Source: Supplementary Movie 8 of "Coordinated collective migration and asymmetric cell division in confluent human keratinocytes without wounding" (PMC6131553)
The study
The authors grow HaCaT cells, a human epidermal keratinocyte line, deprive them of serum, re-stimulate them with serum or epidermal growth factor (EGF), and film and track how they behave.

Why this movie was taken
It is the control for a matching movie of cells starved for 48 h. Here the cells are non-starved (a related figure panel says 2 h of starvation, probably these cells), in EGF and low calcium (0.07 mM), which weakens cell-cell adhesion. Three columns show different plating densities: 1500, 551 and 124 cells/mm². Top row: transmitted light. Bottom row: nuclei, probably labelled with mCherry-Histone H2B as in the matching movie, with particle tracking; magenta circles appear to mark detected nuclei and coloured lines their recent tracks. The meaning of the line colours is not stated. The printed clock runs from 60 to 2044 min, about 16 min per frame. No scale bar.

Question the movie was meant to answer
How do non-starved cells move under these conditions, and does their movement, including how straight their paths are, depend on cell density?

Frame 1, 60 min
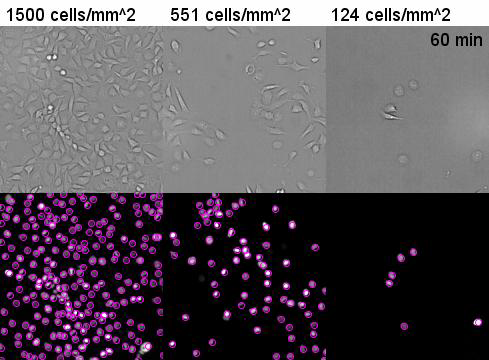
These are HaCaT keratinocytes, epithelial cells that crawl by pushing out an actin-rich lamellipodium, gripping the substrate through integrins and pulling up the rear. In other keratinocyte work, EGF receptor signalling promotes this crawling, while cadherins, which need calcium, couple neighbours into sheets. At 0.07 mM calcium that coupling should be weak, so each cell can largely steer itself, with neighbours acting mainly through collisions and perhaps local signals. The experiment asks whether these non-starved cells hold a direction, and whether crowding changes that.

At 60 min the cells are attached but still mostly separate. At 1500 cells/mm² they are angular or spindle-shaped, with narrow gaps rather than a sealed epithelium, as expected in low calcium. A few are round and refractile, either in mitosis or poorly attached. At 551 cells/mm², loose groups and elongated cells border open substrate; the two panels do not seem to align, so I would not match cells to nuclei there. At 124 cells/mm² there are about six cells: most are round, with no obvious front, and probably not yet polarized, while two lie side by side, one drawn to a point. The histone-labelled nuclei carry no appreciable tracks yet, so speed and straightness cannot be judged.

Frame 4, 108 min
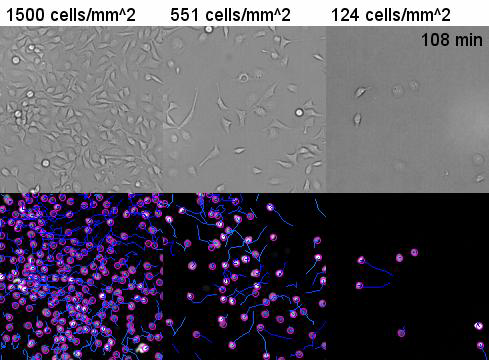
The keratinocytes are now crawling, and polarity separates movers from non-movers. At 124 cells/mm², the two adjacent cells leave in the same general direction while fanning apart, at a fairly even pace and with little turning. They part without a lasting bond, as weak cadherin coupling in low calcium would allow; whether they are sisters or just met is unknown. The round cells nearby barely move, so drift cannot explain the pair's travel, and the earlier guess that round cells lack a stable front gains support.

At 551 cells/mm², cells stretch into long spindles with tails, probably because the front advances before the rear adhesions release. The nuclei tracked at this density, which belong to a different field from the transmitted-light cells, travel far but in mixed directions, some with bends. At 1500 cells/mm², tracks are mostly shorter and more crooked, plausibly from collisions, though some neighbours in one part run roughly parallel. Three intervals are too few to rank straightness by density. One bright, round cell at 551 cells/mm² could be mitotic or loosely attached.

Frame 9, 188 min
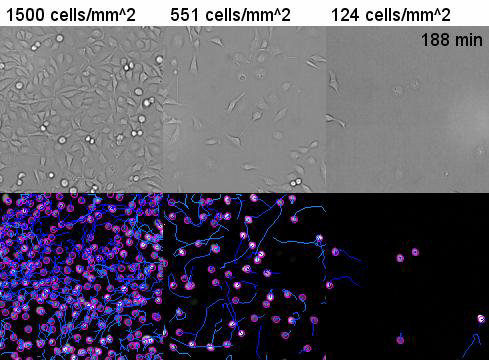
The keratinocytes are now dividing as well as crawling. At 551 cells/mm², the bright round cell flagged at 108 min was mitotic: it becomes a touching pair by 140 min, and a second round cell does the same lower in the field by about 172 min. At 1500 cells/mm², bright round cells multiply and many sit as doublets, probably late mitoses and newborn daughters, although some singles could be loosely attached. During mitosis, cells typically round up by cortical contraction and dismantle most adhesions, pausing migration.

Sparse cells turn too. At 124 cells/mm², the two travellers keep heading the same way but no longer evenly: the upper one slows after 140 min, while the lower advances with a long tail, curving. Another cell approaches a neighbour, reverses sharply and leaves, possibly contact inhibition of locomotion. The round cells remain stationary. At 551 cells/mm², paths extend into long, smooth arcs; crowded tracks look more tangled, so density may limit persistence, but this remains unmeasured.

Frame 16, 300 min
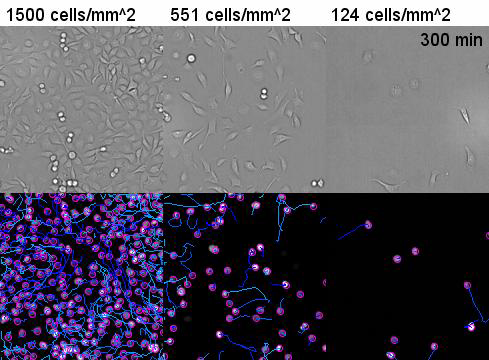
The keratinocytes are switching polarity on and off, so persistence comes in bouts. At 124 cells/mm², the remaining upper traveller stalls, turns back and makes a straight run between about 220 and 268 min, tapered as it goes. By 300 min it has nearly stopped and looks rounder, with no clear tail, probably because its front-rear polarity has collapsed. No contact is visible at its turn, so repolarization may be spontaneous, though an unseen neighbour beyond the field is possible.

Near the opposite edge, an encounter seems to wake a resting cell. A flat resident keeps its place until about 220 min, when a newcomer arrives alongside; by 236 to 252 min the resident has become a spindle and crept off by about two nuclear widths, while the newcomer turns and runs away. Contact probably repolarized both. The two central round cells, which nobody touches, still barely move.

At 551 cells/mm², arcing runners coexist with nuclei that have hardly shifted since 188 min. Division continues: a cell round at 268 min is a pair by 284 min, and another pair appears by 300 min. At 1500 cells/mm², some neighbours form local parallel streams amid tangled tracks, so crowding may align cells despite weak adhesion.

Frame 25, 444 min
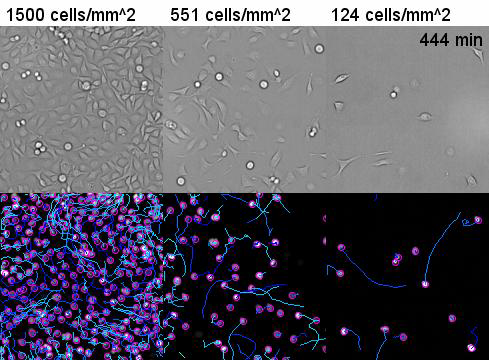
A stationary keratinocyte is dividing while its sparse neighbours make long, directed runs. At 124 cells/mm², one of the two central cells, flat and immobile until about 364 min, is round and highly refractile by 380 min and a touching pair by 428 min, so rounding to splitting takes roughly 50 min. This revises the earlier reading: that cell was attached and cycling, so its stillness may have reflected preparation for mitosis rather than simply poor polarization. Its neighbour stays put.

The newcomer that was deflected from the resident meanwhile turns sharply around 316 min and then crosses most of the field at a fairly even pace, curving only gently, so its new front stays stable for about two hours without a sheet to guide it. Another enters and sweeps a smooth arc past the stationary cell. The stalled upper traveller repolarized and left the field.

At 551 cells/mm², round cells at 396 min become pairs by 412 min, and long arcs coexist with static nuclei. At 1500 cells/mm², the earlier parallel streams give way to differently oriented ones, suggesting transient alignment, while many paths remain crooked.

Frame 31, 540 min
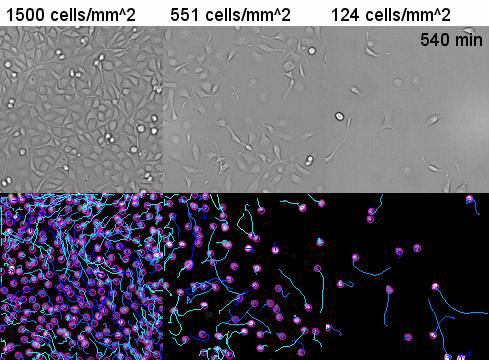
Division is handing the sparse population both a mover and a stayer. At 124 cells/mm², the new sisters separate by 476 min. One polarizes and crawls away in a smooth arc, while the other flattens beside the old stationary neighbour and barely moves. Sisters sharing density and medium therefore differ, so motility also depends on each cell's own polarity state, perhaps on unequal inheritance or respreading.

The long-distance runner holds its course to the field edge. Another cell enters, comes close to a flat, stationary resident around 492 min, then turns sharply away. The resident becomes spindle-shaped and leaves in a different direction, which suggests contact made both repolarize, although coincidence is possible. A crawler that doubled back is round and refractile by 540 min, probably entering mitosis.

At 551 cells/mm², round cells become pairs by 476 and 492 min. At 1500 cells/mm², tracks briefly curl into a swirl beside parallel streams, so local alignment keeps re-forming.

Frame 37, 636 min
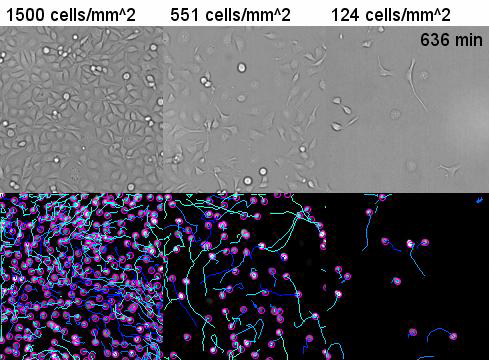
The sparse keratinocytes complete another division, and one long run ends beside resting cells. At 124 cells/mm², the crawler that was round at 540 min was indeed mitotic: it stays round through 588 min, is a pair by 604, about an hour after rounding, and its daughters have parted slightly and look tapered by 636. Re-adhesion and front-rear polarity are thus returning within about half an hour of the split.

The runner heads straight toward the two stationary cells until about 588 min, when it lies against them; its nucleus then nearly stops while long processes still trail. By 604 min the resident it first reached shifts away and becomes angular, with drawn-out processes; the other creeps off by only about a nuclear width. Contact-induced repolarization is plausible, although image detail cannot show membrane contact itself.

At 551 cells/mm², round cells become pairs by 588 and 620 min, amid long arcs. At 1500 cells/mm², paths that tended slightly up and down the field at 540 min tend slightly crosswise now. The bias is weak, so local alignment is shifting rather than locking in.

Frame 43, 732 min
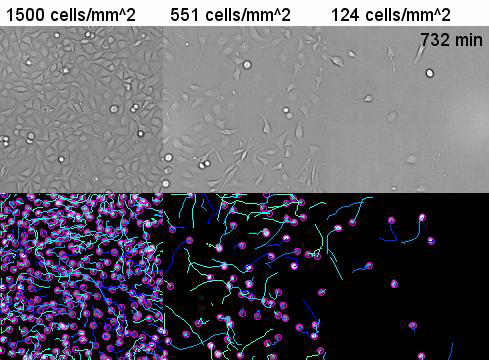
Mitosis now stops a keratinocyte outright, while its neighbours reverse and leave. At 124 cells/mm², the flat resident that the runner reached keeps creeping away from it, by about two nuclear widths in all between 588 and 684 min, then becomes round and refractile by 700 min and is still round at 732, probably in mitosis. Complete stillness is therefore not needed before rounding, and stillness does not always lead to division: two other flat cells remain still. The stalled runner creeps toward the angular resident until about 668 min. By 684 the resident has turned toward it and the two lie close together, but the runner has already begun to back off; it then arcs away while the resident turns off too. Contact inhibition of locomotion fits, but touching is not resolved.

At 551 cells/mm², round cells split by 652, 668 and 700 min, and two that are round at 700 are pairs by 732. Rounding to splitting takes roughly half an hour to an hour. At 1500 cells/mm², a bright cluster present around 668–700 min largely disperses, probably daughters respreading, which weakens the poor-attachment explanation for those cells.

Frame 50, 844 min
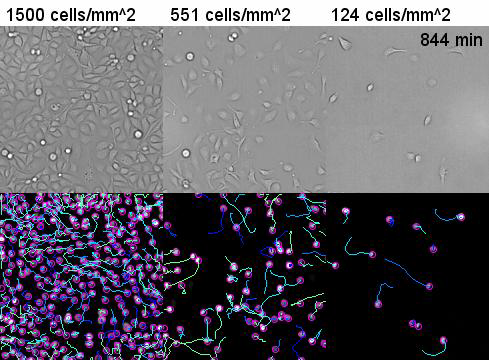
The sparse keratinocytes leave rest by different routes: one divides, one migrates, and two newborn cells settle into rest. At 124 cells/mm², one of the two cells that shared the open space is round and refractile by 764 min and stays so through 812. It is a pair by 828, and the daughters still lie side by side at 844. Its rounding-to-splitting time of roughly an hour is ordinary here, since earlier sparse divisions took about 50 to 65 min. The other resident begins to move between 764 and 796 min, just as a tapered runner passes close by, then turns and crawls away. A brief contact may have triggered its polarization, but touching is not resolved. The runner continues smoothly, curving only gently.

The upper round cell splits by 748 min. Both daughters separate by a few nuclear widths, flatten by about 812 and then hardly move, unlike the earlier mover-stayer pair. Neither sister takes up crawling, so rest can be shared after division.

At 551 cells/mm², round cells become pairs by 764 and 844 min. At 1500, a weak crosswise tendency persists in the upper and middle field while tracks lower down differ, so alignment remains local.

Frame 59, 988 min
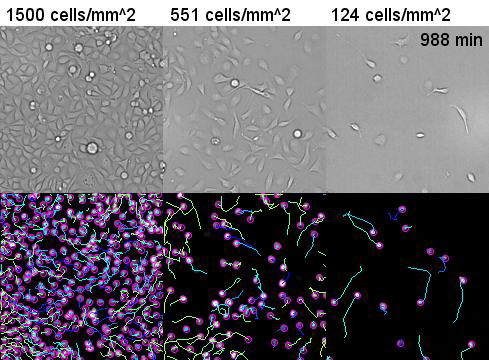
The sparse keratinocytes are renewing their polarity after both division and encounters. At 124 cells/mm², a spread cell rounds by 860 min and is a pair by 892. Both daughters then run the same way on nearly parallel paths. The earlier-born pair separates differently: one sister crawls to the field edge while the other flattens and stays. Division therefore does not impose a mover-stayer split.

The runner curves back toward an incoming crawler, and by 924 min they appear to touch. They then part, the crawler turning about ninety degrees, strong support for contact inhibition of locomotion. Yet another entrant doubles back with no visible neighbour nearby, so contact is not required for turning.

At 551 cells/mm², three nuclei travel along almost the same line, perhaps following one another, and round cells become pairs by 924 and 956. At 1500, the crosswise streams largely break into shorter, mixed paths. An unusually large cell rounds by 940 and remains unsplit at 988, with bright histone signal at its position, possibly a polyploid mitosis.

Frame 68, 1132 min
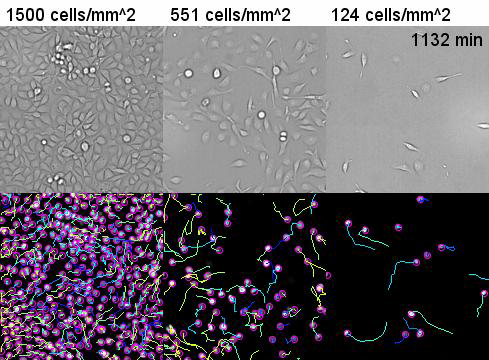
The sparse keratinocytes meet, disperse and reverse as they keep re-establishing a front. At 124 cells/mm², the sisters born by 892 min, until now moving in parallel, both turn back between about 1020 and 1050 min and retrace much of their course, still nearly parallel and tapered. A shared polarity state or shared local cue could explain this. Elsewhere, an arcing runner and the crawler converge on a flat resident, one on each side, by 1020 min. Afterward the runner heads away upward, then turns sharply, while the crawler curves down and leaves. The resident also sets off, moving several nuclear widths by 1132 min after hours of near rest. Contact inhibition of locomotion fits the two crawlers, and the same encounter probably gave the resting cell a front.

At 1500 cells/mm², the oversized round cell becomes irregular and lobed at 1004–1020 min, then resolves by 1036 into two bright bodies that flatten by about 1084. A third, paler body is a neighbour that already lay beside it at 972–988. The size still suggests a polyploid mitosis, but the outcome looks like two daughters, with no clear sign of multipolar division.

At 551 cells/mm², round cells become pairs by 1020 and 1132 min, and several more are round at 1132. Some nuclei there share linked paths, perhaps following neighbours.

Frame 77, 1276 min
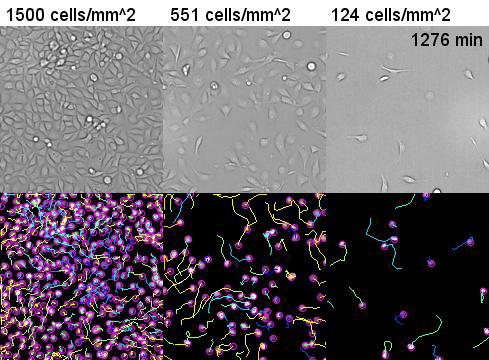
The sparse keratinocytes keep rebuilding their front, and one shows that rounding need not mean mitosis. At 124 cells/mm², a crawler runs up beside a flat resident by about 1148 min while a second cell stands on the resident's other side. Both visitors then turn back, as in contact inhibition of locomotion, but the resident stays put, so encounters do not always mobilize a resting cell. As it retreats, the crawler becomes compact and refractile by 1180 min, yet its nucleus keeps advancing and no second nucleus appears. By 1244 it is tapered again, probably after its lamellipodium retracted or its adhesion weakened temporarily.

The two cells that ran parallel at 1132, probably the sisters, first turn the same way, then diverge: one heads off upward while the other swings down and back until it lies against the crawler from 1244 min, just below another flat resident. Their shared polarity was therefore temporary.

At 551 cells/mm², the cells round at 1132 have different fates. One is a pair by about 1148, another by 1180, but a third turns star-shaped by 1180, as if blebbing, and stays a compact refractile body, so mitotic failure or death is likelier than division. New round cells follow by 1276. Several nuclei trace one shared arc, consistent with following neighbours despite weak adhesion. At 1500, much of the upper bright cluster flattens, while tracks stay short and mixed.

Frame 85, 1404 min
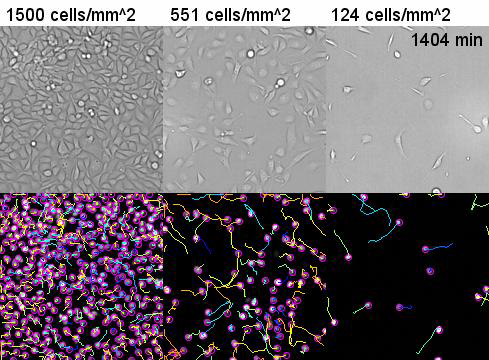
The sparse keratinocytes are again separating after an encounter, and this time a long-resting cell leaves too. At 124 cells/mm², the two crawlers pressed together at 1276 min lie just below a flat resident born at 748 min, which had crept only slowly since. Between 1292 and 1308 min that resident becomes a spindle, runs off and reaches the edge by about 1372. This is strong, though single, evidence that crowding by crawlers can end a rest of about nine hours. Of the two crawlers, one loops upward toward the edge, while the other swings back, reverses around 1340 min and runs smoothly the opposite way. The separation fits contact inhibition of locomotion, but the later reversal shows no obvious collision. By 1404 this cell is compact and refractile; the earlier false alarm means mitosis remains only one possibility.

Another crawler runs toward the other flat resident and slows after about 1356 min, when its nucleus is passing close by. That resident stays put, so proximity alone does not reliably mobilize a resting cell.

At 551 cells/mm², the shared arc breaks up: followers fan out and some double back, so following is temporary too. One round cell becomes a pair by 1292, but another stays round from about 1340 to 1404, either in a longer mitosis or loosely attached. At 1500, the lower bright cluster largely flattens, a new doublet appears and paths remain short and mixed.

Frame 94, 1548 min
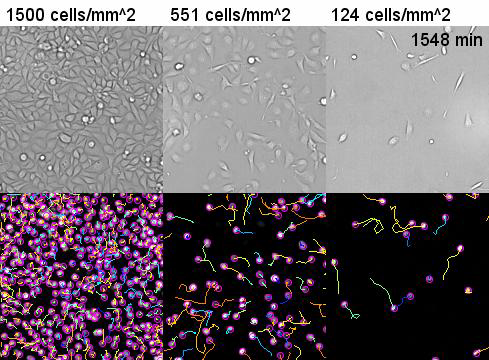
The sparse keratinocytes keep exchanging resting and running states, and several now converge. At 124 cells/mm², the cell that was compact and refractile at 1404 min keeps advancing and is tapered by about 1468, with no pair seen, another case of temporary rounding without division. The crawler that slowed beside the flat resident drifts a little farther, nearly stops from about 1468 and is flat by 1548, probably losing its dominant front. From about 1484 two separately arriving crawlers reach it and press against each other and it; by 1548 their two nuclei lie close together. Meeting here slows cells and holds them in company rather than scattering them at once.

Two neighbouring cells elsewhere separate: one runs off, then turns sharply after about 1468, while the other slows to near rest by 1548. Another spindle doubles back and leaves with no obvious collision. A crawler comes alongside a slow resident by about 1516–1532; by 1548 the resident has shifted away and the newcomer is compact. Contact-induced repolarization is plausible, but touching is unresolved.

At 551 cells/mm², two round cells split by 1484. One had been round since about 1340, so that mitosis lasted more than two hours, against about an hour for the other. A third breaks up into an irregular bright cluster by 1436, dividing or blebbing. At 1500, one round cell is a pair by 1436, while a bright cluster elsewhere changes shape through 1532 without a clean split. Paths remain short and mixed.

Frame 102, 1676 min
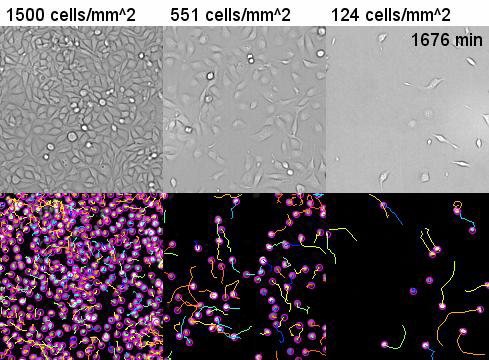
The sparse keratinocytes keep re-choosing their front, mostly by sharp turns between straight bouts. At 124 cells/mm², an upward-running spindle reverses by 1596 min with no obvious collision. As it descends, a newcomer climbing from below comes close around 1628–1660, then veers away sideways. Contact inhibition of locomotion fits, though touching is unresolved. Two stalled cells restart: the flattened crawler leaves the group after about 1596, and the cell that had slowed to near rest sets off after about 1612 and reaches the edge by 1676, so polarity loss was reversible. Two flat residents hardly move.

The two crawlers that met in that group now travel as one: from about 1596 their nuclei stay side by side within what looks like a single angular body. Because both came in as separate cells, failed division is not the explanation. They are probably tightly apposed despite the low calcium; fusion is possible but less likely.

At 551 cells/mm², mitotic timing varies: one cell rounds by 1580 and is a pair by 1660, while another, already round at 1548, splits only by 1676. The refractile body that blebbed at 1180 still drifts without dividing, which favours a dying or detached cell. At 1500, an oversized, partly rounded cell never becomes strongly refractile, which argues against mitosis; paths stay short and mixed.

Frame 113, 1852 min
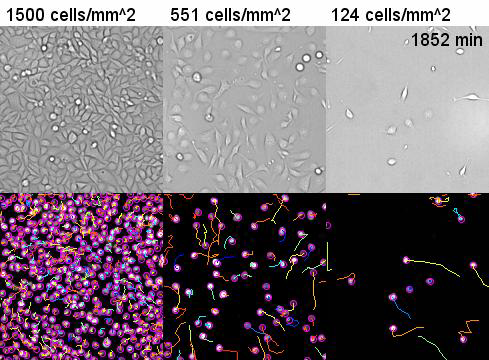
The sparse keratinocytes continue to alternate between straight runs and turns, while some neighbours stay at rest. At 124 cells/mm², a spindle curves round and from about 1788 min runs almost straight across the field, passing close to one of the two flat residents. Neither resident moves, more evidence that proximity alone does not mobilize them. Lower down, three crawlers run together at 1772 min, their bodies adjoining. By 1788 they are apart and by 1820 they head three ways: one creeps on upward, one backs off trailing a long process, and one leaves downward. That dispersal is a good example of contact inhibition of locomotion, with little adhesion holding the cluster. The two apposed cells travel up together to the edge, their nuclei still close, so that partnership lasts for hours while other encounters break within minutes.

At 551 cells/mm², one cell round from about 1756 shows two small bodies by 1836 and has respread by 1852. Three round cells lie near each other at 1852. One has been round since about 1676 and another since 1788, and the third rounded only between 1820 and 1852; none has yet split, so mitoses are becoming long or stalled. The older refractile body remains undivided, favouring detachment or death. Two nuclei briefly share an upward route, then diverge. At 1500, the oversized cell persists without splitting, so it was not in ordinary mitosis. Paths remain short and mixed.

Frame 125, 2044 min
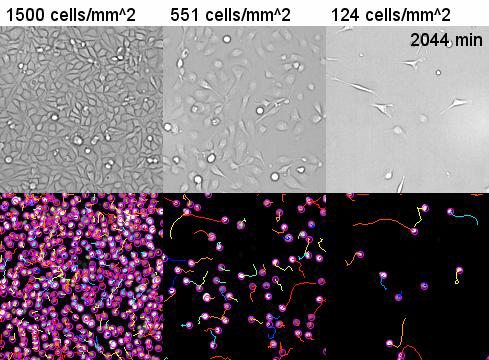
The sparse keratinocytes give the clearest example yet of contact inhibition of locomotion. At 124 cells/mm², two crawlers near the flat residents extend long processes toward each other by 1916 min, and these appear to meet at their tips at 1948 while both nuclei have almost stopped. By 1980 the processes are gone; the lower cell then runs downward, while the upper creeps the other way. The fronts probably collapsed on contact, as in classic collisions in other cells (PMC2927909), with little cadherin adhesion to hold them. The spindle that had crossed the field also comes tip-to-edge with the upper crawler at about 1884, shortens and runs back the other way. A further cell turns twice with no obvious neighbour, so spontaneous repolarization persists. One resident creeps by about a nucleus width.

At 551 cells/mm², the upper round cells resolve one by one: one is a pair by 1884 after more than three hours, one by 1916 after about an hour, and the third, round since 1788, only by 2028, about four hours. New round cells appear from 1884, and one has not split by 2044. Prolonged mitosis has several causes, including light damage during fluorescence imaging in other human cells (PMC10620154); the cause here is unknown.

Non-starved cells still make long bouts at 551 and 124 cells/mm², interrupted by turns. At 1500 a nucleus typically ends only about half as far from its start, over about 100 min, as at 551, along more crooked paths, so crowding limits straight travel.

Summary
HaCaT keratinocytes crawl by building a front and pulling up a rear. EGF probably promotes this crawling, while low calcium weakens the cadherin bonds that would hold neighbours together. By 108 min movers and resters coexist. Sparse cells then alternate straight runs, such as the field crossing before 444 min, with stalls, reversals and rests. Many turns follow encounters, most clearly at 1772–1820 min, when three cells meet and scatter, and at 1916–1980 min, when processes meet and withdraw, fitting contact inhibition of locomotion; others have no visible neighbour. Encounters also seem to mobilize some resting cells (220–252, 1020–1132, 1292–1372 min), but not all.

Cells divide at all three densities; in the sparse field, splits appear by 428, 604, 748, 828 and 892 min, each within about an hour of rounding. Some later mitoses at 551 cells/mm² last two to four hours. At 1500 cells/mm², weak local streams fade as nuclei roughly double in number: neighbours' directions become less alike, and travel over about 100 min falls by some 40%.

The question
Largely answered for crowding. Non-starved cells move actively but intermittently, and most turn repeatedly. Over about 100 min, the ratio of net to total travel is about 0.5–0.6 at 1500 cells/mm², against 0.7–0.8 at 551, and the difference holds for cells that cover similar path lengths. At 124 cells/mm² moving cells are fastest, but their straightness (about 0.65–0.85, few cells) cannot be ranked against 551: open space lengthens bouts without preventing turns. In the matching starved movie, measured the same way, straightness at the middle density is similar, but neighbours there come to share a direction much more strongly. What non-starved cells mainly lack is therefore a lasting common direction, rather than an ability to run straight. Each density is one field, the two movies' densities differ, tracking swaps affect the dense field most, and the two rows at 551 show different fields.

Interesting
1. Rest can be long yet reversible. Both daughters of the 748 min split flatten and creep only slowly. One leaves after two crawlers press together beside it (1244–1308 min), while the other stays nearly still to 2044 min. Some other resters divide. The behaviour is clear; contact as the trigger is plausible from few cases. Rac activity imaging with a cell-cycle reporter, while single crawlers are steered into resters, would test it.

2. Sisters sometimes share movement: one pair ran in parallel and turned back almost together (about 1020–1050 min), another split into mover and stayer (476–540 min), and the 748 min pair both rested. Inherited polarity or a local cue could explain matches. Confidence is low, with so few pairs. Comparing many sister pairs with unrelated neighbours would test it.

3. At 551 cells/mm², most early round cells split within about 30–80 min, but several later ones took two to four hours (1340–1484, 1676–1884, 1788–2028 min), and one blebbed at 1180 min and never divided. Light damage prolongs mitosis in other human cells (PMC10620154); depleted medium or abnormal chromosome number could also contribute. The delays are clear and their cause unknown. Repeating with less fluorescence exposure and refreshed medium would separate these.

